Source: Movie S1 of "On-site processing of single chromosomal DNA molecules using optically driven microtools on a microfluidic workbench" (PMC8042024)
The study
The authors make micrometre-sized tools from SU-8 photoresist, fix enzymes to their surface, move them with optical tweezers inside a microfluidic channel, and test whether they can act on single DNA molecules at a chosen point.

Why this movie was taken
It shows a tool carrying the endonuclease DNaseI being used on one chromosomal DNA molecule from fission yeast (S. pombe). The purified DNA is stained with the intercalating dye YO-PRO-1, caught on micropillars and stretched by buffer flow (300 nL/min, 37 °C). The tool is a cuboid of about 6 × 6 × 10 µm, held with its long axis along the laser beam; SU-8 is itself fluorescent. Single greyscale fluorescence panel, 100× objective, no cells. Nothing in the frames is labelled except the clock and scale. Real-time movie, 128 frames; the printed clock runs from about 3 min 1.7 s to 3 min 5.6 s (last digits blurred). Scale bar 20 µm.

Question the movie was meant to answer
What, if anything, happens to a stretched DNA molecule when a DNaseI-carrying tool is brought to it, where along the molecule, and how soon?

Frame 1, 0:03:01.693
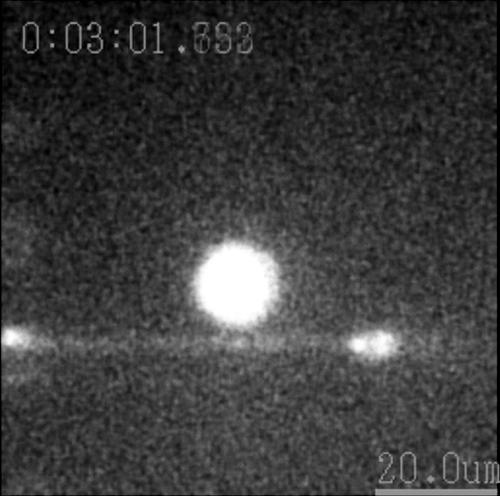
A single fission yeast chromosomal DNA molecule, stripped of its cell, is held on micropillars and drawn out by buffer flow. S. pombe chromosomes are 3.5 to 5.7 Mb, over a millimetre of duplex, so what is in view is probably only a short part. YO-PRO-1 intercalates between base pairs, so brightness mainly reports how much DNA is packed into a spot: the thin, faint strand is extended DNA, while the two bright masses, nearly 60 µm apart, are probably DNA still coiled or bunched. The left mass sits against one of a column of faint round hazes about 19 µm apart, probably out-of-focus pillars. No such haze lies at the right mass, and a faint tail runs on beyond it, so it is probably a bunch along the strand rather than a pillar-held end.

DNaseI hydrolyses the phosphodiester backbone with little sequence preference, using divalent cations. It mostly nicks one strand at a time, so severing the duplex usually needs nearby nicks on both strands. Because the enzyme is fixed to the tool, cutting should be confined to where the tool's surface meets the DNA. A cut in DNA under tension should let the ends separate and recoil.

At this moment the strand runs apparently unbroken between the two masses. SU-8 glow makes the tool look almost in contact, but the strand lies nearly 10 µm from its centre and the body is only about 6 µm across, so its enzyme surface is probably still some 5 to 6 µm away. No cleavage is evident.

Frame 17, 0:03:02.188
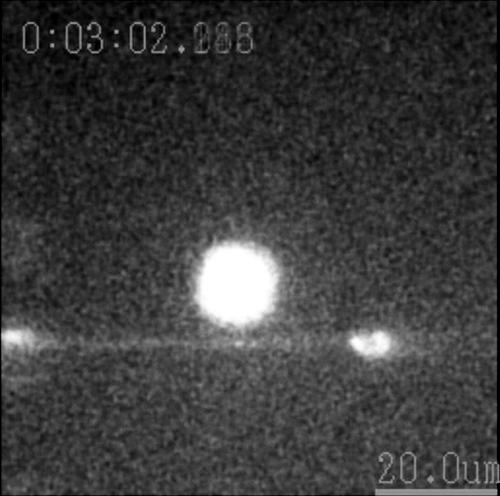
The DNA stays in one piece over this half second: the faint strand still runs between the two masses, which keep their spacing, and neither side recoils. The tool holds its place beside the strand without moving closer. That does not show DNaseI to be inactive: allowing for the SU-8 glow, the tool's surface is probably still several micrometres from the duplex, out of reach of an enzyme fixed to it.

The strand now looks thinner and crisper, but the tool's outline and the right-hand mass sharpen with it, so a focus change explains this better than rising tension. In that sharper view the mass resolves into bright lobes around a dimmer centre, as looped or bunched DNA would look. A small bright spot persists on the strand beside the tool. It may be a local fold of DNA, or stray light from the SU-8, and is not evidence of cutting.

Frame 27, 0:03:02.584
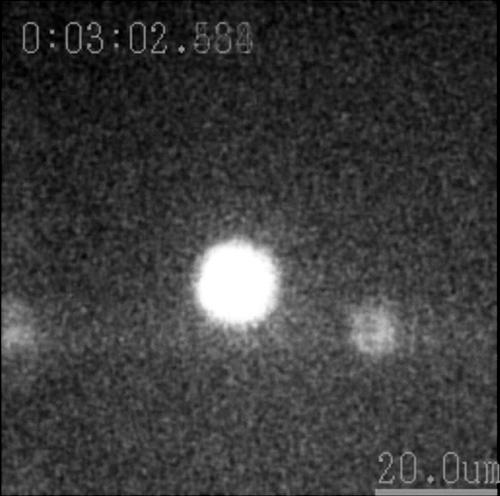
The DNA has probably not been cut here; it has left the focal plane. For most of the interval the strand still links the two masses, then within roughly 0.15 s it fades along its whole length while both masses dim and spread into soft discs. A double-strand break should instead open a gap at the tool, with free ends recoiling or swept along by the flow. The masses keep their spacing and shift slightly together toward the tool's side, as expected if the whole molecule moved relative to the optics.

The tool stays sharp, probably because the trap holds it at a nearly fixed height relative to the objective. If so, this refocusing also changes the tool's height relative to the DNA, and so which part of its DNaseI-bearing side, if any, faces the duplex. With the strand now too blurred to see, its continuity cannot be judged; a cut is neither shown nor excluded until focus returns.

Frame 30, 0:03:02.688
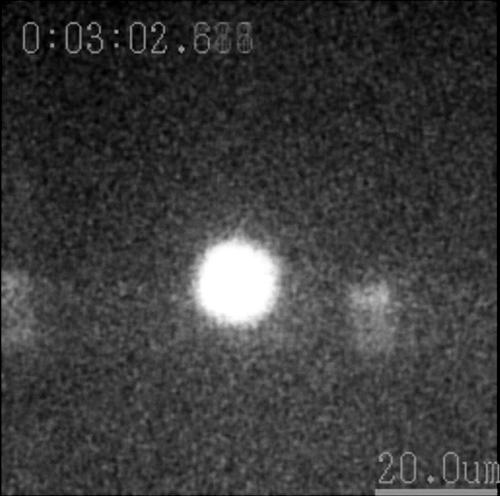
The DNA is probably being carried sideways, bringing its line across the tool's position, rather than being cut. Over about 0.1 s both end masses lengthen in the same direction, across the strand's axis and toward the tool's side. The right-hand one then brightens at its leading end while its trailing end fades. Averaging of successive frames, also suggested by the overlapping clock digits, would blend old and new positions this way, so the lengthening need not be DNA uncoiling in the flow.

The two masses do not move equally: the left one has gone roughly 8 to 10 µm, the right one only about 7 µm. A free molecule carried as a rigid line would not tilt like this. The right bunch may be lagging because its strand is catching on the tool, although the blurred images make these distances approximate.

The tool shifts by less than 0.5 µm, so the stage was probably moved, carrying the pillars and DNA past the trap. A straight line between the masses' new positions would run through the tool's outline. With the DNA still out of focus, though, it may pass above or below the tool, or bend against it. No strand, gap or recoiling end can be seen, so neither contact with DNaseI nor cleavage can be judged.

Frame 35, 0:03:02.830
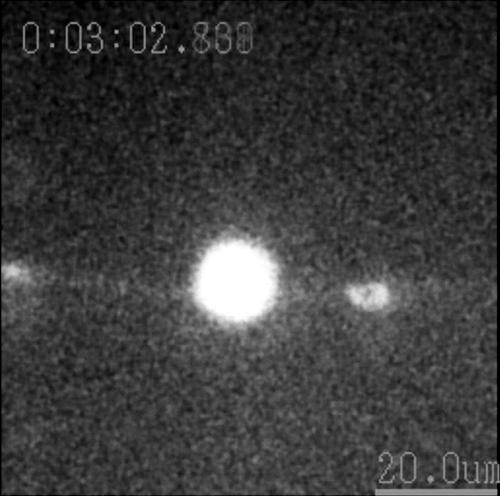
The DNA comes back into focus lying across the tool, with no sign yet that it has been severed. Over about 0.14 s both end masses sharpen at their new positions while the trailing glow fades in place. This supports the earlier view that their lengthening was frame averaging during a sideways shift, not DNA uncoiling. The left mass has moved about 11 µm, the same distance as the faint pillar hazes beside it, so it stayed anchored while the stage carried the pillars. The right mass moved only about 7.7 µm and lags by about 3 µm, so it is not held by the same pillar array; it is probably restrained by its own strand, caught on the tool. It again shows bright lobes around a dimmer centre, so its looped or bunched DNA came through the move largely unchanged.

A very faint strand reappears between the left mass and the tool, and less clearly on the other side. The strand was invisible just before, so this is unlikely to be a leftover image. Neither arm has recoiled far, which argues against a completed cut under tension. The SU-8 glow hides the middle, where DNaseI could now be touching and nicking the duplex, or the DNA could be passing above or below the tool.

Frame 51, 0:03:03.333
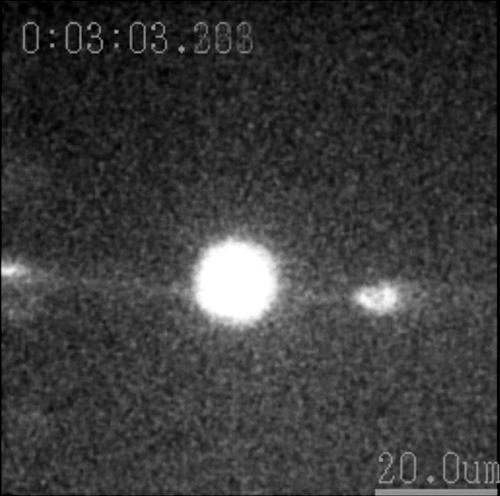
The DNA is still held taut across the tool, and DNaseI has not visibly severed it after about half a second in this position. The faint strand is now traceable from both end masses to the tool, and neither arm shortens toward its mass. The left arm slopes to the tool's flank on the side the DNA came from and the right arm leaves level with it, so the path is bent by more than a micrometre from a straight line, meeting about 2.8 µm from the tool's centre. That is close to the half-width of the tool's body, so the tool is probably pressing on the strand and holding duplex against the enzyme. Any nicks made there would be invisible, and the SU-8 glow hides the contact itself.

In the last quarter second the right-hand bunch begins to drift away from the tool, by nearly 1 µm. The pillar hazes at the other side stay still, so this is not a stage shift: DNA is starting to be drawn downstream. A faint tail beyond the bunch shows that the molecule continues past it.

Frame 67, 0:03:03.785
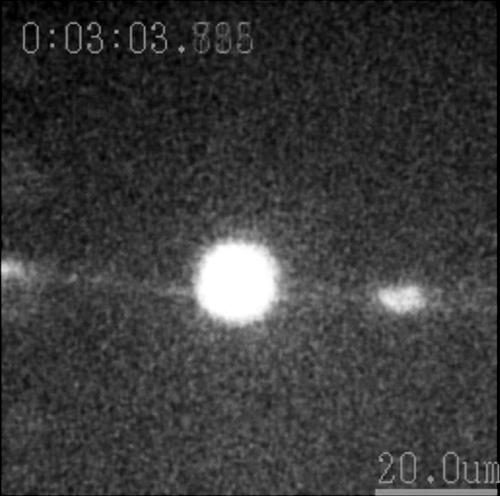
The right-hand DNA bunch is sliding away from the tool, so the molecule is being drawn downstream, though a DNaseI cut is not shown. The bunch travels nearly 4 µm, soon reaching about 8 µm/s. The pillar hazes do not move, and a bunch that slides is unlikely to be wrapped around a fixed pillar.

The strand appears still to carry load through the tool. The left arm stays extended to the tool's flank and keeps its brightness, and the left bunch, although it stays in place, loses roughly a tenth of its YO-PRO-1 signal, as it would if DNA were being pulled out of it. The tool itself creeps downstream by about 0.2 µm, as if dragged by the strand. Each change is small, but they point the same way. The right arm grows fainter beside the tool without disappearing, as expected if it is being drawn thinner.

The alternative is that DNaseI has already severed the duplex under the SU-8 glow and the flow is carrying off the free part. That should have left a gap beside the tool, and should have unloaded the left bunch rather than drained it. No gap or free end is seen.

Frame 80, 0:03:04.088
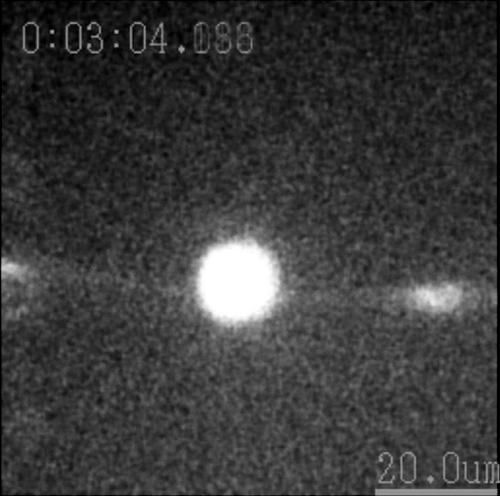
The right-hand DNA bunch is pulled downstream faster, yet the molecule still seems joined through the tool. The bunch moves another 5.5 µm or so, and its speed roughly doubles partway through the interval, from about 8 to 18 µm/s. Speeding up means that drag is gaining on whatever restrains the bunch. That could be a weakening link, as DNaseI nicks would give, but it could equally be DNA paying out from the upstream coil, with drag growing as more of it passes downstream.

Paying out has some support. The left bunch stays put while its signal continues to fall slowly, and the left arm drops to little more than half its brightness late in the interval without recoiling, as a strand does when the same DNA is spread over more length. The pillar haze next to the bunch does not dim, so defocus is a poor explanation. Tension is known to raise YO-PRO-1 binding [PMC4557362], which would brighten the strand, not dim it.

The right bunch lengthens along its path and gains a diffuse trailing edge, from DNA drawing out or motion blur. A faint arm still spans the space between the tool and the bunch, so no completed cut is visible.

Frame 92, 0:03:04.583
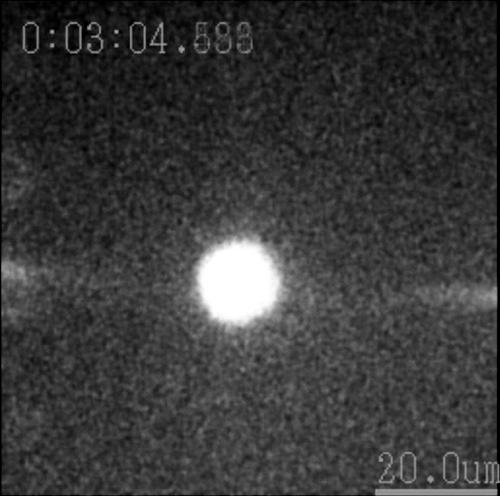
The flow is carrying the right-hand DNA bunch out of view and drawing it out, while a thin strand behind it still reaches back to the tool. The front of the bunch runs at roughly 25 to 30 µm/s and passes the edge of the field; its trailing side advances more slowly and stays behind as a dim, tapering tail, so the bunch stretches as it goes. Such a tail is probably coiled DNA being pulled apart by drag.

In single frames no strand stands out between tail and tool, but when the frames of the interval are combined a faint line persists there, right up to the tool's glow. The bunch has by now moved more than 20 µm from where it started. Had its end been cut free at the tool when it first slid, this stretch should be empty, so a completed break at the tool has probably not yet happened.

The upstream side shows the same pull. The left bunch stays anchored but loses about a fifth of its signal, faster than before, while the neighbouring pillar haze is unchanged; its arm fades without recoiling; and the tool is displaced further downstream. The strand is therefore probably under rising load, drawing DNA out of the upstream coil across the DNaseI surface.

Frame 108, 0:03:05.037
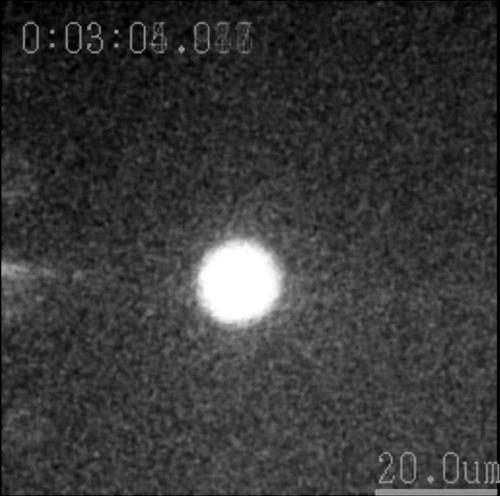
The right-hand DNA bunch has now left the view, but a trace of the strand that followed it remains, so the molecule is probably still joined at the tool for most of this interval. The bunch's tail fades as it goes, and after it has cleared the field a very faint, steady line can still be made out from the tool downstream when frames are combined. It holds about the same brightness for roughly the last third of a second, as a stretched strand would, rather than emptying from the tool outward as it should behind a freed end.

The left-hand DNA remains anchored beside its pillar, with its signal down to a little over half of what it was when the strand first lay across the tool. It has narrowed into a streak that tapers toward the tool, the shape of a coil being drawn out into its strand. The pillar haze beside it does not change, so this is not simply refocusing. The tool reaches its farthest downstream position, about 0.5 µm from where it sat before the bunch began to slide, while the pillars stay still. A trapped tool displaced this way is probably being dragged by DNA pressed against it.

Together these signs suggest high load and no completed DNaseI cut yet. The line is close to the detection limit, and a shift of the trap itself could also have moved the tool.

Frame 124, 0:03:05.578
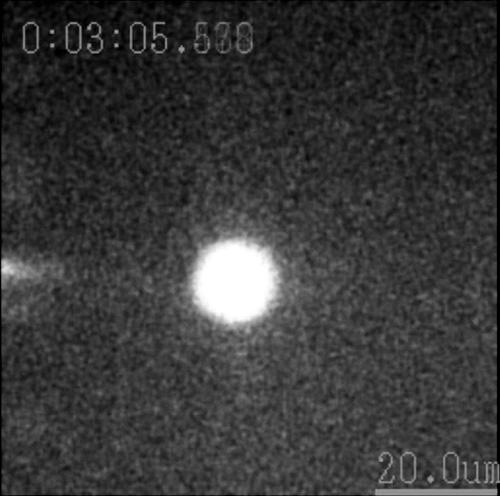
The molecule now seems to be released: within about 0.3 s at the start of this interval three signs of load reverse together. The tool springs back upstream by about 0.65 µm, having crept the other way since the bunch began to slide. The anchored left bunch, which had been draining, regains most of its lost YO-PRO-1 signal through the interval, and its root brightens. The faint line downstream of the tool drops to about half and nearly vanishes. The pillar hazes neither move nor brighten, so a stage shift or refocusing cannot account for this.

A double-strand break at or near the tool would do all three: the downstream part is swept away, the upstream DNA recoils into its coil, and the trap pulls the unloaded tool back. This puts the break at about 3:05.0 to 3:05.3, some 2.3 to 2.5 s after the strand was brought across the tool. DNaseI acting on strained, nicked duplex is the likely cause.

The recoil is partial. About 10 µm of bright tapering streak is clear, but a very faint arm still extends most of the way to the tool, as flow would keep even a cut arm extended. The SU-8 glow hides the break itself. The strand could instead have slipped off the tool or snapped under load, a deliberate trap movement could have shifted the tool, and this movie has no enzyme-free tool.

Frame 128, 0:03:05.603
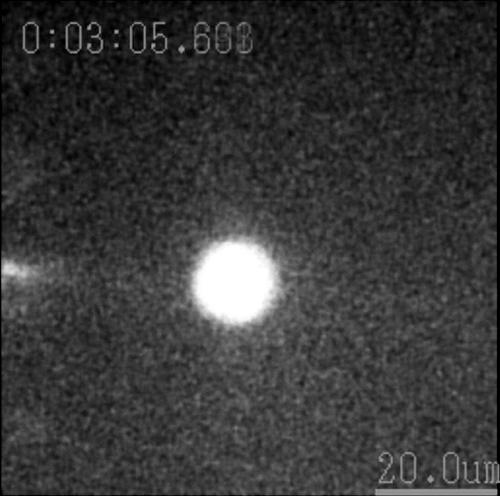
The DNA left at the upstream anchor goes on gathering slightly over this last, brief interval: its bright root gains about a tenth in signal, continuing a steady rise, until it is as bright as when the strand was first laid across the tool. The streak still tapers out within about 10 µm. That fits a recoiling upstream end that has nearly settled, where flow drag balances the DNA's elastic tendency to coil. A very faint arm toward the tool can still be made out when frames are combined, so the stub is probably longer than the bright streak. The tool stays at its upstream position, with no sign that it is loaded again.

The anchored DNA shows no sign of breaking up or being lost away from the tool; its signal has recovered rather than fallen, so its earlier dimming was not bleaching or digestion. That fits DNaseI acting only where its carrier touches the duplex, but it is weak evidence: the time is short, and scattered nicks would leave YO-PRO-1 staining largely unchanged. Nothing here separates enzymatic cutting from mechanical breakage or the strand slipping off the tool.

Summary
YO-PRO-1-stained fission yeast DNA is stretched by flow. DNaseI fixed to the tool hydrolyses backbone bonds, and the duplex parts only when nicks on the two strands lie close together. At 3:01.7 the strand ran intact past the tool, probably 5 to 6 µm from its surface. Around 3:02.6–2.8 the stage carried pillars and DNA about 11 µm sideways. The right bunch moved only about 7.7 µm, and the strand came back into focus bent against the tool.

From about 3:03.05 the right bunch slid downstream, accelerating from about 8 to nearly 20 µm/s, stretched, and left the field. The strand probably held during this time: faint arms persisted on both sides of the tool, the anchored left bunch lost about 45% of its signal, and the tool crept about 0.5 µm downstream. At about 3:05.0–5.3 this load was released. The tool sprang back about 0.65 µm, the downstream line almost vanished, and the left bunch began to recover, reaching its earlier brightness by the end.

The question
The movie answers partly. The molecule probably parted at or near the tool about 2.3 to 2.5 s after the strand was brought across it. The bunch's slide, starting about 0.3 s after contact, was probably DNA being drawn out under load rather than the cut itself: a strand was still detectable beside the tool after the bunch had moved more than 20 µm (3:04.58). The break is never seen, because SU-8 glow covers the contact; its position is inferred from the strand's path and its time from the simultaneous release. A weak trace remains downstream at the end, close to the detection limit. Without an enzyme-free or inactivated tool, the movie cannot show that DNaseI, rather than pulling, slippage off the tool or photodamage, caused the release.

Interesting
1. The tool behaves like a force gauge: it moves downstream as the bunch slides and returns within about 0.25 s, while the pillars stay within about 0.1 µm. Moderately sure that this is DNA drag. A deliberate trap movement would look similar, so record the trap position and stiffness; the displacement would then give the force at which the duplex parted.

2. The left bunch drained and refilled while the pillar haze beside it stayed constant. This suggests that DNA was paid out across the enzyme surface and then recoiled, so DNaseI may have met many micrometres of duplex rather than one point. Moderately sure, although part of the bunch lies outside the field. Image the whole anchor, and repeat with inactivated enzyme.

3. The right bunch lagged the pillars by about 3 µm and had no pillar haze beside it, so it was probably tethered only through the strand. What first set it sliding is open: early nicking, slack coming out of the upstream coil, or one strand of a folded pair parting first. Low confidence. Illumination of cyanine-stained DNA can also cause photocleavage [PMC5687005]. Vary light, dye and flow with active enzyme, and use calcium- and magnesium-free buffer or EDTA as a no-cutting control.

